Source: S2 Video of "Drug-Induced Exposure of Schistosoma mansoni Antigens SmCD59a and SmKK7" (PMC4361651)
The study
The authors grow larvae (schistosomula) of the parasitic blood fluke S. mansoni in culture from mechanically transformed cercariae, in medium with human blood mononuclear cells, human serum and a little whole blood. They add praziquantel, artemether or oxamniquine at different larval ages and examine the larvae, including whether antibodies can reach two chosen antigens.

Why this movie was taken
It belongs to a set of live recordings, one per drug plus a solvent control (0.1% DMSO). Here 10 µM praziquantel was added to 14-day larvae, which were analysed at day 21 ("late treatment"). It is a single-panel, transmitted-light colour view with no fluorescent marker or antibody. In the paper's images of untreated larvae, black material is hemozoin, a product of blood feeding, in the gut. No clock or scale bar is printed; frame interval and real duration are not given.

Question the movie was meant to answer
What are the shape and the movement, if any, of larvae of this age after exposure to praziquantel?

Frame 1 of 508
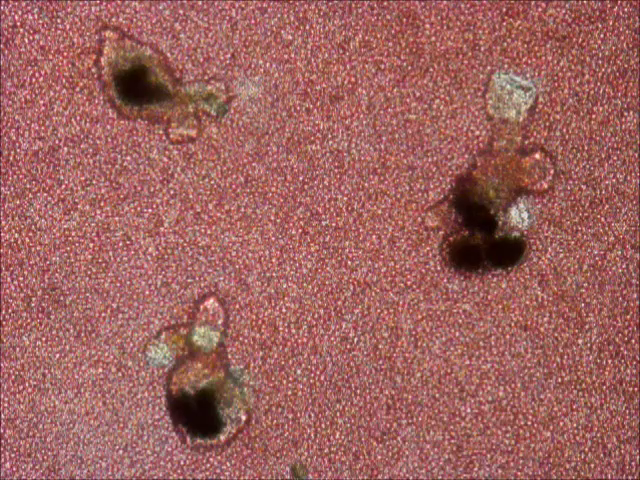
Three *S. mansoni* larvae lie in a bed of fine grains, probably the settled blood cells they are cultured with. A larva of this age is a muscular tube wrapped in a living syncytial tegument, with an oral and a ventral sucker and a forked gut whose limbs join behind into one loop; the solvent-control recording shows this loop outlined in black in smooth, lengthening and shortening bodies. Larvae swallow red cells, digest the hemoglobin and store its heme as hemozoin. In other work praziquantel opens a schistosome TRPM channel; calcium enters, muscle contracts and the surface vacuolates [PMC6901322]. The movie probes what shape and movement remain after treatment begun at day 14.

All three larvae have fed, since each holds dense black material, most likely hemozoin, but it is packed into solid lumps rather than an open loop; in one it forms several lobes, perhaps swollen gut limbs. Their outlines are not those of smooth tubes: the bodies are short and swollen, with clear rounded bulges and pale granular knobs. The clear bulges fit tegument lifting off as blebs, though some could be suckers or a body end. The granular knobs could be extruded tissue or attached blood cells, but the front of a control larva has the same pale, granular look, so some may be head tissue. The shape suggests contraction and surface damage, but one frame cannot show whether the muscles still work.

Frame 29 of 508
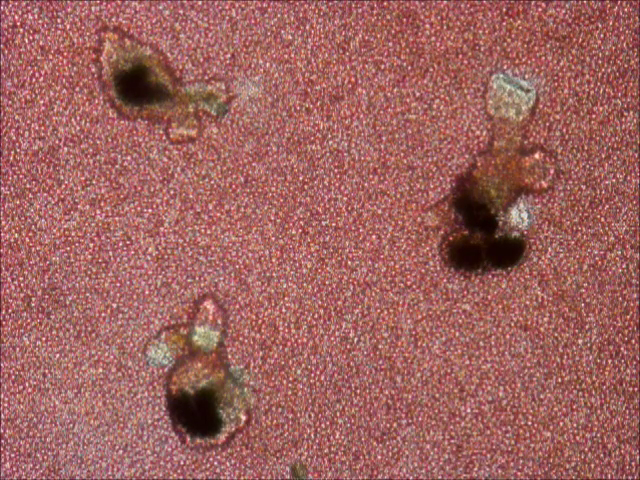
The larvae show no working body-wall stroke over this interval: none lengthens, shortens, bends or travels, and the constrictions between their swollen parts stay as they were. The hemozoin also keeps its place, so no strong gut or body contraction is pushing the contents about. At most, the clear tip of the lower larva narrows and leans slightly, and the clear bulge on the larva with the lobed gut loses some of its smooth round outline. These changes could be weak local muscle twitches, but they are small enough that a slight focus shift could explain them.

Sustained contraction after calcium entry would fit this fixed, compacted shape, but so would flaccid paralysis or death, and the frames cannot separate these. With the frame interval unknown, the stillness may also simply be a short pause between movements.

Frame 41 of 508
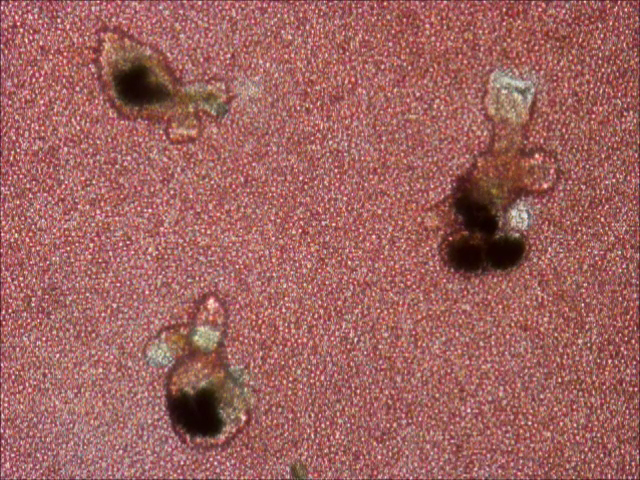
The larva with the lobed gut is still moving, most strongly at one end. Its pale terminal knob, flat-ended from the start, narrows and squares off further, and the dark edge across its tip swings from oblique to nearly transverse. Most of the change comes in one step midway and then persists. The blood cells at a distance do not shift, so stage drift cannot explain it. The clear bulge and the hemozoin lobes shift slightly away from the knob in the same step, and the blood cells around the body are nudged, so the pull or pressure reaches the body behind. Muscle contraction is the probable cause, though passive deformation of damaged tissue remains possible. The tip of the lower larva again leans slightly; the third larva does not visibly change.

With its neck and the clear bulge beside it, the knob could be the head end with the oral sucker, and the bulge the ventral sucker, which makes extruded tissue or attached cells less likely. If so, the larva keeps muscle activity at the front, while its hemozoin-filled body is only shifted. That argues against complete paralysis or death in this larva, but no coordinated crawling follows.

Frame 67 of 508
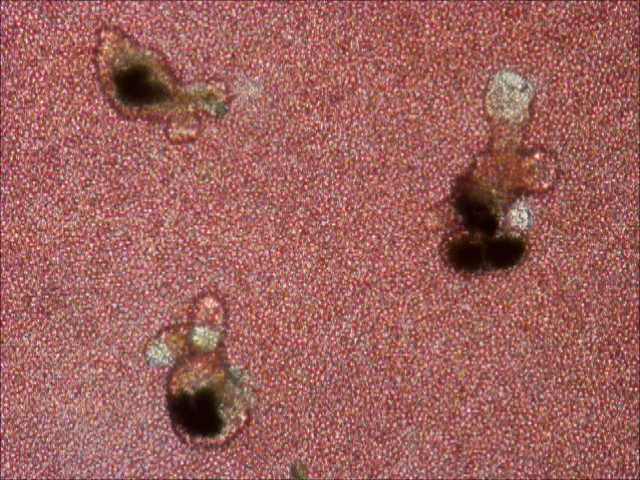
The larva with the lobed gut now relaxes the terminal knob it had squared off: the flat end rounds up and the dark edge across it shrinks to a short mark on one side, step by step. The hemozoin lobes drift part of the way back as it does so. A shape that forms and then reverses is what active muscle would produce, so passive deformation of damaged tissue is now less likely. It also strengthens the guess that this knob is the head end, perhaps with the oral sucker opening and closing, though no mouth can be made out.

The lower larva changes too. Its clear tip goes from pointed to blunt and rounded while its hemozoin and pale knobs stay put, so this tip is probably also a muscular body end rather than a simple tegument bleb. The third larva shows no clear movement.

In both moving larvae the shape changes stay at one end. The swollen, hemozoin-filled bodies are at most shifted a little and do not visibly lengthen or shorten, so some muscle still cycles locally without driving a whole-body stroke. Whether the rest is held contracted or is flaccid remains open.

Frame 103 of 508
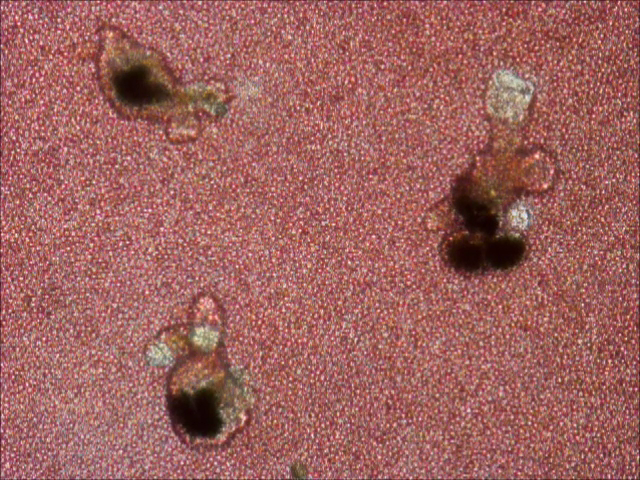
The larva with the lobed gut contracts its terminal knob a second time, but only partly. The knob finishes rounding up at first; then a dark mark spreads step by step obliquely across the tip, which ends angular mainly on one side, without the flat, sharp-cornered end it had before the last relaxation. Squaring, rounding and squaring again is a repeating cycle, so living muscle under some nervous or intrinsic drive is now the best explanation. The oblique edge could be the rim of an oral sucker tilting or partly closing, though no mouth is resolved. The clear bulge beside it changes little.

The lower larva's clear tip draws in slightly on one flank and narrows, partly reversing its earlier widening. The third larva begins to push out its narrow end a little, too little on its own to be called a stroke.

The hemozoin-filled bodies neither shorten nor lengthen visibly. Praziquantel exposure has left local activity at the ends of at least two larvae, without whole-body strokes so far.

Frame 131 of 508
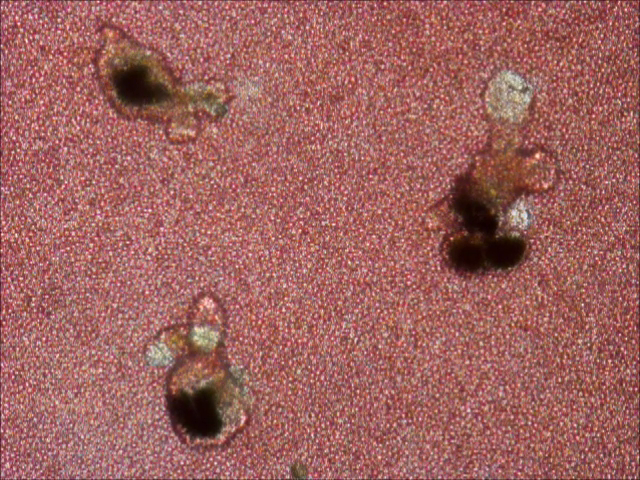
The larva with the lobed gut relaxes its terminal knob for a second time. The angular end holds briefly, then rounds up over a short stretch and stays rounded, while the oblique dark edge shrinks to a mark on one side. Returning to nearly the same shape after each contraction means the muscle there both shortens and releases, which argues against a fixed spastic contracture at this end. It fits an oral sucker or head end working repeatedly, perhaps in weak probing or swallowing, but no mouth or gut flow is visible.

The third larva is moving too. Its narrow end has been pushing out slowly and now stands as a small blunt tip on a slight neck, while the front of its hemozoin spreads a little toward it. Circular muscle squeezing the neck could drive tissue into the tip; slow elastic recoil could also do it. Because its pale granular stalk lies at the opposite side, this narrow end may be the tail. The lower larva's tip changes only slightly.

The bodies do not shorten, so these local changes still produce no crawling.

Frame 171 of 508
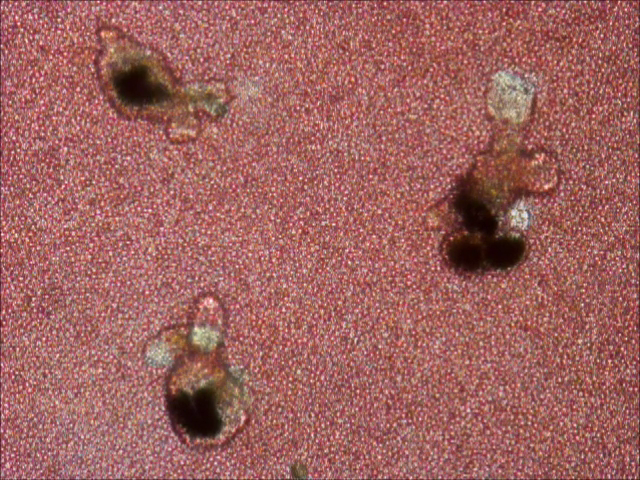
The larva with the lobed gut contracts its terminal knob for the third time. The knob stays rounded for most of the interval, then squares off in two steps near the end, with its tip flattened and angular and the dark oblique edge back across it. The long relaxed phase before it fits intermittent muscle firing, and the recurrence points to a slow, roughly repeating drive, though its true rate is unknown.

The third larva contracts in the same late steps. Its narrow end, pushed out until now, draws back slightly, and the front of its hemozoin moves away from that end, so fibres running along the body probably shorten. Two separate larvae changing together could be chance, or a shared jolt or other stimulus; the blood cells away from them do not shift, so the whole dish has not moved in view. The recording advances in small jumps with repeated frames between them, which may also bunch events that were not simultaneous.

The clear bulge becomes rounder and smoother as the knob squares. Flukes have no body cavity, so muscle squeezing one part may displace fluid-filled tissue into another; tilting of the front end in focus could also explain it.

The lower larva shows no clear movement, and no body makes more than this slight stroke.

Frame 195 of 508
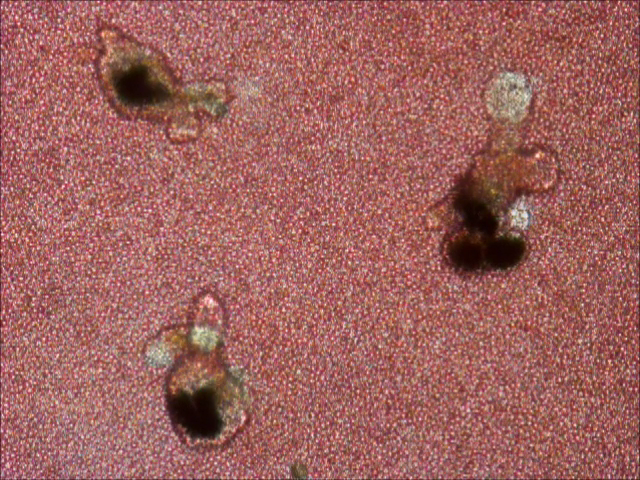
The larva with the lobed gut relaxes its terminal knob for the third time. The flat, angular end holds at first, then its corners soften and it rounds up gradually while the dark oblique edge fades to a few marks. Release that takes many frames fits muscle letting go as calcium is cleared, with elastic tissue restoring the shape, though calcium itself is not seen. Contraction onset may be faster, but the recording advances in jumps, so its speed cannot be read. Praziquantel has evidently not locked this muscle in contracture.

The clear bulge stays rounded as the knob relaxes. That weakens my earlier suggestion that tissue is displaced between the two; they may act independently, or focus may have produced the earlier pairing.

The third larva's hemozoin is drawn slightly further from its narrow end and then eases back, probably the tail of its last contraction. The lower larva's tip becomes slightly more pointed at the end, perhaps a weak twitch. None of the bodies travels.

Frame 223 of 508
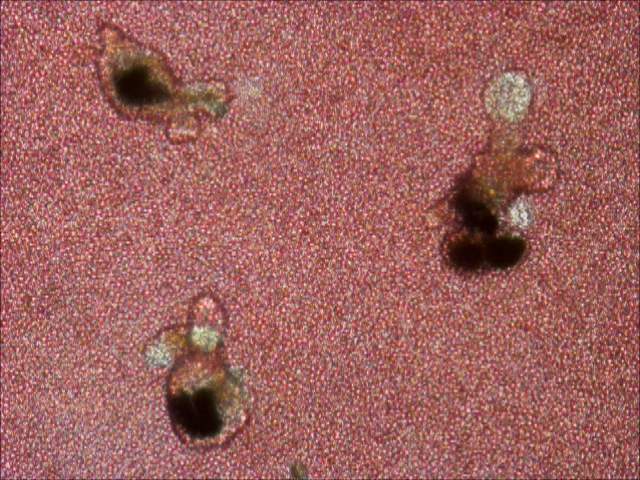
The larva with the lobed gut is in a relaxed phase: its terminal knob stays rounded throughout and the last dark marks on its tip fade, with no fourth contraction. A rest of this kind between contractions fits the intermittent firing suggested earlier. The clear bulge loses some of its smooth outline while the knob is already at rest, which again argues against a fixed link between the two.

The third larva extends its narrow end again. The small blunt tip on a slight neck becomes a smoother, pointed cone that reaches slightly further out. Circular muscle easing at the neck, or the tip stretching out, could do this; together with its earlier draw-back it makes a cycle, which focus alone would not explain. The lower larva's clear tip also goes from pointed to rounded, repeating its earlier slow change.

Muscle activity therefore survives in all three larvae, while none makes a crawling stroke.

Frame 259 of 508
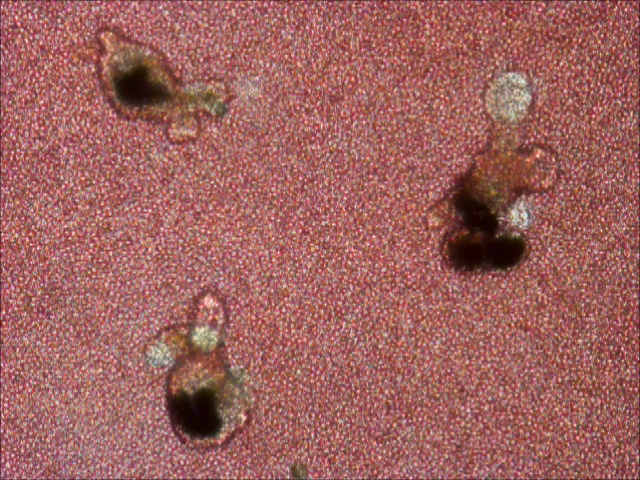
The third larva contracts visibly, and this time its body takes part. The pointed cone lasts most of the interval, then late on shortens in a step into a small blunt tip on a clear neck; the front of the hemozoin is pushed away from that end at the same time and a pale granular area opens behind the tip. Longitudinal fibres probably draw the end in while circular fibres tighten at the neck. Because dark gut contents move with it, this is a partial stroke of the body and not just of its tip; the stalk at the far side stays put.

The lower larva's clear tip goes from rounded to narrower and longer, another turn of its slow cycle. The larva with the lobed gut stays mostly at rest. A short dark mark comes and goes on its knob, but the tip does not square off, so this is at most a weak, incomplete contraction. Its clear bulge changes without a full knob contraction, again suggesting that the two act independently.

Local muscle can thus still shorten part of a body in one larva, though nothing travels.

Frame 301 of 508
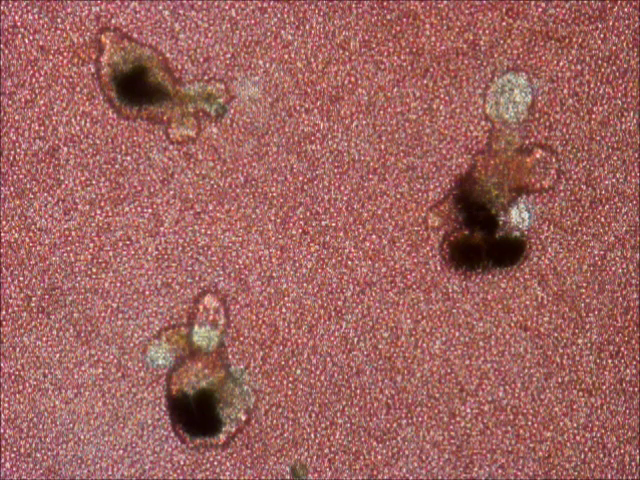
The third larva first deepens its contraction and then lets go. Its narrow end keeps drawing in, and its hemozoin keeps shifting away from it, for more than half the interval; then the tip and neck merge into a broader, smooth cone and the hemozoin moves more than halfway back. A contraction of end and body that builds, holds and reverses is strong evidence of working longitudinal muscle, with elastic tissue probably restoring the shape.

The lower larva's clear tip also widens slightly and rounds off, another turn of its slow cycle.

The larva with the lobed gut stays at rest. Its knob remains rounded, with slight changes in outline too small to count as a contraction. The pause between full contractions is thus lengthening, perhaps through irregular firing or fatigue.

No larva travels. The third larva's stroke stays within its swollen half and does not become a crawl.

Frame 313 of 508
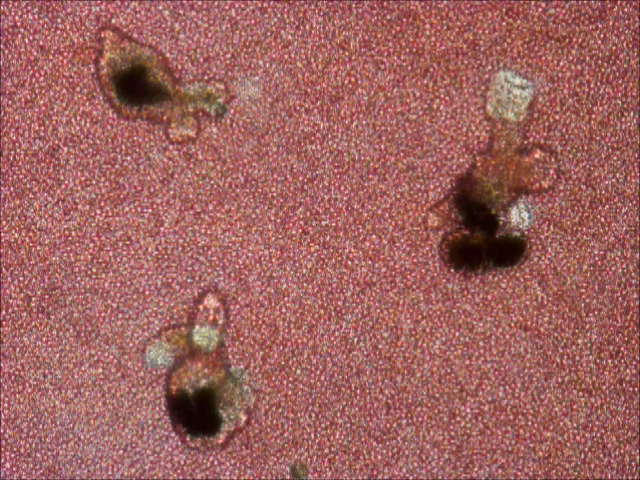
The larva with the lobed gut fires a fourth full contraction of its terminal knob after its long rest. The knob stays rounded until the very end of the interval, then squares off in one recorded step, with its tip flat and angular and the dark oblique edge back across it. The muscle still shortens fully, which weakens my suggestion of fatigue; the pause was roughly twice the earlier spacing, so irregular nervous or intrinsic drive is more likely. Neighbouring blood cells are pushed aside around this larva, and its hemozoin lobes shift slightly away from the knob, so the force reaches the body.

The lower larva's body moves for the first time, in the same step. Its hemozoin jumps forward toward the neck and nearby blood cells shift with it, as they would if the body wall or gut muscle around the dark mass had squeezed. A shared jolt or stimulus could have triggered both larvae, since blood cells at a distance stay still, but chance is possible.

The third larva's narrow end finishes extending. So body muscle is not simply dead or locked in the lower and third larvae, although neither crawls.

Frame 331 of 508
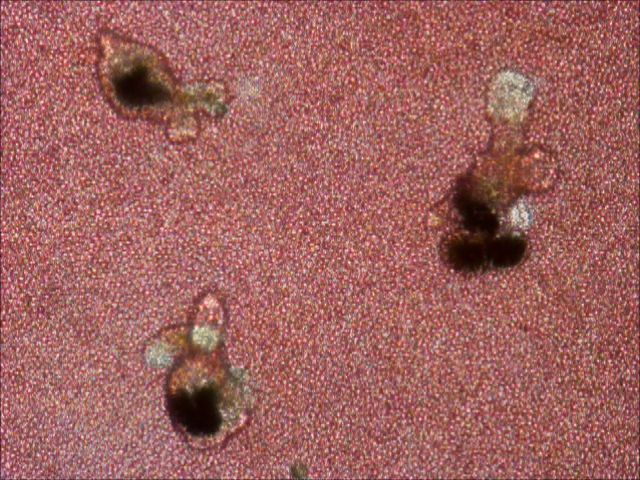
The third larva makes a marked body contraction late in the interval. Its narrow end is pulled in, its shoulder on one side broadens, and its hemozoin is pushed away from the end, all in the direction of its previous stroke. Longitudinal muscle probably shortens that half of the body again.

The lower larva carries its own contraction further and holds it. Its hemozoin moves forward in a second step, to about a twenty-fifth of the dark mass's length from where it lay, while the clear rim behind it widens and its outline puckers. That fits body-wall or gut muscle squeezing the contents forward.

The larva with the lobed gut tightens its terminal knob once more, then begins its fourth relaxation: the corners soften and the dark edge breaks up into faint marks. The muscle there can still switch off as well as on, so praziquantel has not driven this end into lasting contracture, probably because the cells still clear calcium, although calcium is not measured here.

Body muscle has therefore been recruited in two larvae, in short strokes that move gut contents but not the animals.

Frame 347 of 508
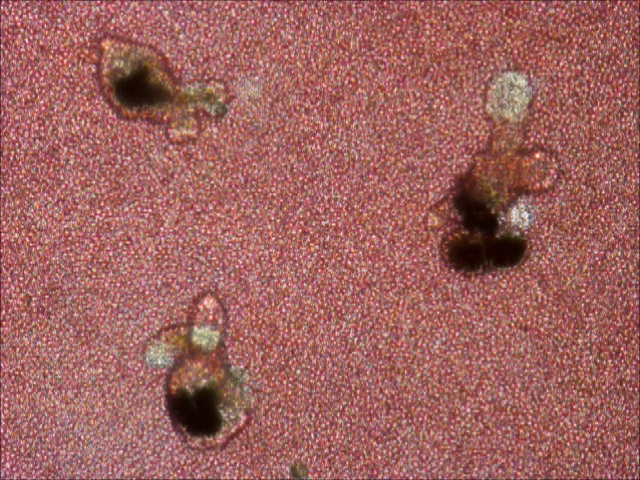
The third larva keeps shortening into its strongest contraction so far. Its narrow end is drawn in until only a small pointed tip stands on broad shoulders, the hemozoin is pushed well away from it, and the pale granular area between them fills out. Compared with its fully extended state, the swollen half has lost roughly a tenth of its length. Longitudinal muscle with a sustained drive is the best explanation; the bed of blood cells away from the larva has not moved.

The lower larva starts to release: its hemozoin slides back slightly from its forward position, slowly compared with the step that took it there. Its clear tip also rounds a little.

The larva with the lobed gut completes the relaxation that was only partly done at the last note. Its terminal knob loses its slight corners in small steps and settles into a smooth oval, with no new contraction; elastic tissue and internal pressure probably restore the resting shape once the fibres let go. The clear bulge barely changes.

The three larvae now differ in phase, so their muscle is not driven in common.

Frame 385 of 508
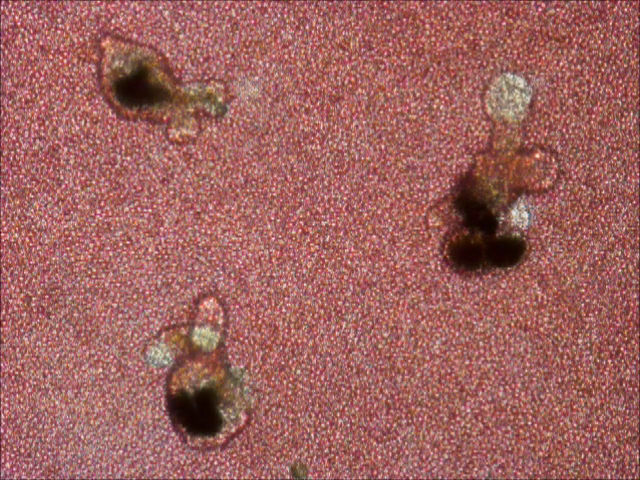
The third larva holds its contraction. Its narrow end eases out only slightly, while the hemozoin stays displaced from it throughout. Its earlier stroke had reversed by a comparable time, so this one is being held longer; continued drive or slow calcium clearance could keep the fibres short, and neither is visible here.

The lower larva keeps relaxing slowly and unevenly, with its hemozoin still forward of its resting place at the end. Its clear tip draws in and narrows slightly, in keeping with its slow cycle.

The larva with the lobed gut stays in its resting phase: its terminal knob remains rounded, going from a tall oval to a more circular outline with faint dark marks, and no fifth contraction. A second pause after a complete contraction fits irregular, intermittent firing better than a steady rhythm. A small, thin flap on this larva, beside its hemozoin, goes from pointed to rounder and fainter. It could be lifted tegument slackening or a fold pulled by muscle beneath, but a focus change could do the same.

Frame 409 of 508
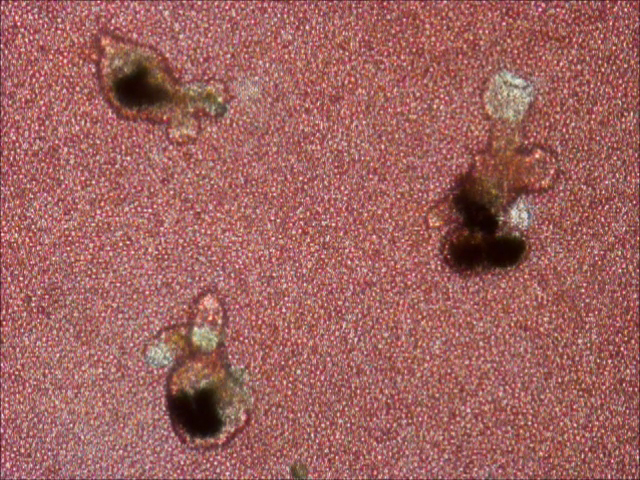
The larva with the lobed gut contracts its terminal knob for the fifth time. The knob stays rounded for most of the interval; then a dark edge appears obliquely across its tip and the end flattens into corners. Its return to nearly the same shape after a rest longer than the early ones, but shorter than the last, supports intermittent firing at irregular spacing, with no clear sign of fatigue.

The thin flap beside this larva's hemozoin becomes better defined and more pointed, reversing its earlier softening. Weak muscle pulling a tegument fold could do this, but focus remains a plausible cause.

The lower larva nearly completes its relaxation: its hemozoin slides back almost to where it lay before its contraction, and its clear tip extends and broadens. A contraction that built in two recorded steps has taken most of a hundred frames to undo, so release is much slower than shortening here. The third larva stays contracted, with its hemozoin still displaced and its narrow end only slightly further out.

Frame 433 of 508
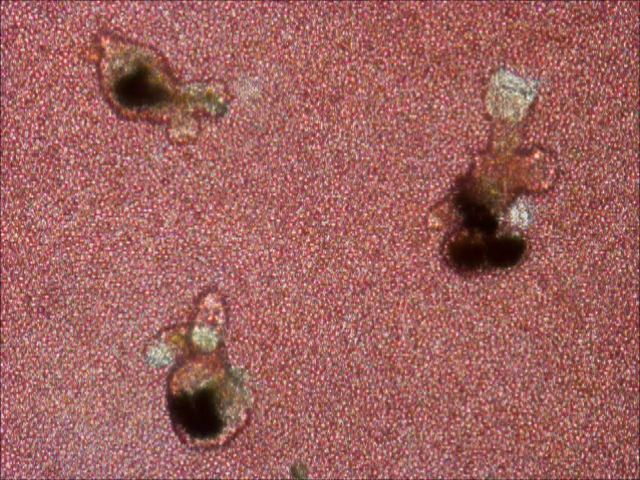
The larva with the lobed gut carries its fifth contraction further and holds it. Its terminal knob was only partly flattened at the last note; now its corners sharpen in steps, one side draws out to a point, and the dark oblique edge lengthens into a band across the tip, with no release by the end. Muscle fibres may be recruited progressively, tilting or partly closing what could be an oral sucker rim. The hemozoin lobes behind shift very slightly away from the knob, as in the first and fourth contractions, so a little of the force probably reaches the body without shortening it.

The lower larva's hemozoin finishes returning to its resting place, which ends its body contraction. Its clear tip narrows, becomes more pointed and leans slightly, probably another turn of its slow cycle.

The third larva stays contracted, with its narrow end drawn in and its hemozoin displaced. This hold is far longer than its earlier one, so a more lasting contracture of that half is possible, though not yet proved.

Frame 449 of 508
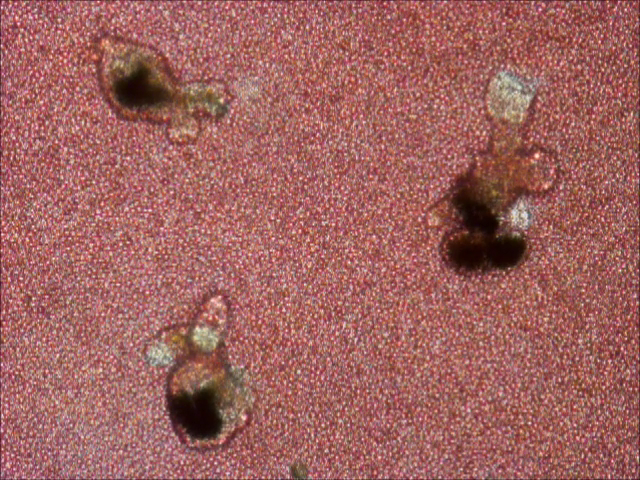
The lower larva bends its clear tip, a clearer movement than its earlier narrowing. The tip swings step by step away from the pale knob at the larva's side, becoming slimmer and slightly shorter, while its base and the hemozoin stay put. A lean in one direction over a fixed base is best explained by longitudinal fibres shortening more on one flank, and it is hard to produce by focus alone. This strengthens the view that the tip is a muscular body end rather than a tegument bleb.

The larva with the lobed gut still holds its fifth contraction. Its terminal knob stays angular, but the dark band across the tip shortens and thins, possibly the start of release. The long hold suggests continued drive to these fibres or slow calcium clearance, neither of which is visible here.

The third larva, already contracted, draws its narrow end in a little more and shifts its hemozoin slightly further from it, so the muscle there is still being driven rather than passively set.

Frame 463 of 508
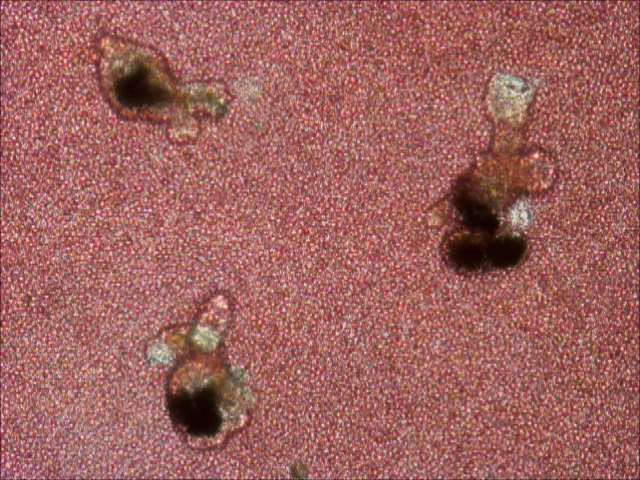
The lower larva contracts its body a second time while its tip is still bent. In one recorded step its hemozoin jumps forward toward the neck by about as much as in its first contraction, the clear rim behind it puckers into folds, and the neighbouring blood cells are dragged with it. It then stays there. The repeat of the same shape after a full relaxation points to living body-wall or gut muscle, and the tip leans a little further the same way, so both parts of the animal are active together.

The larva with the lobed gut tightens its terminal knob again instead of releasing it, in the same step. The tip flattens and draws back slightly toward the neck, the corners stay sharp, and the dark band that had thinned spreads across the end again. My suggestion that release was starting therefore looks wrong; fibres within a continuing contraction more likely eased and were re-engaged. As before, a shared stimulus to both larvae or a chance coincidence in a recording that advances in jumps could explain the timing.

The thin flap on that larva becomes more sharply pointed, with focus a possible cause. The third larva remains contracted without clear change.

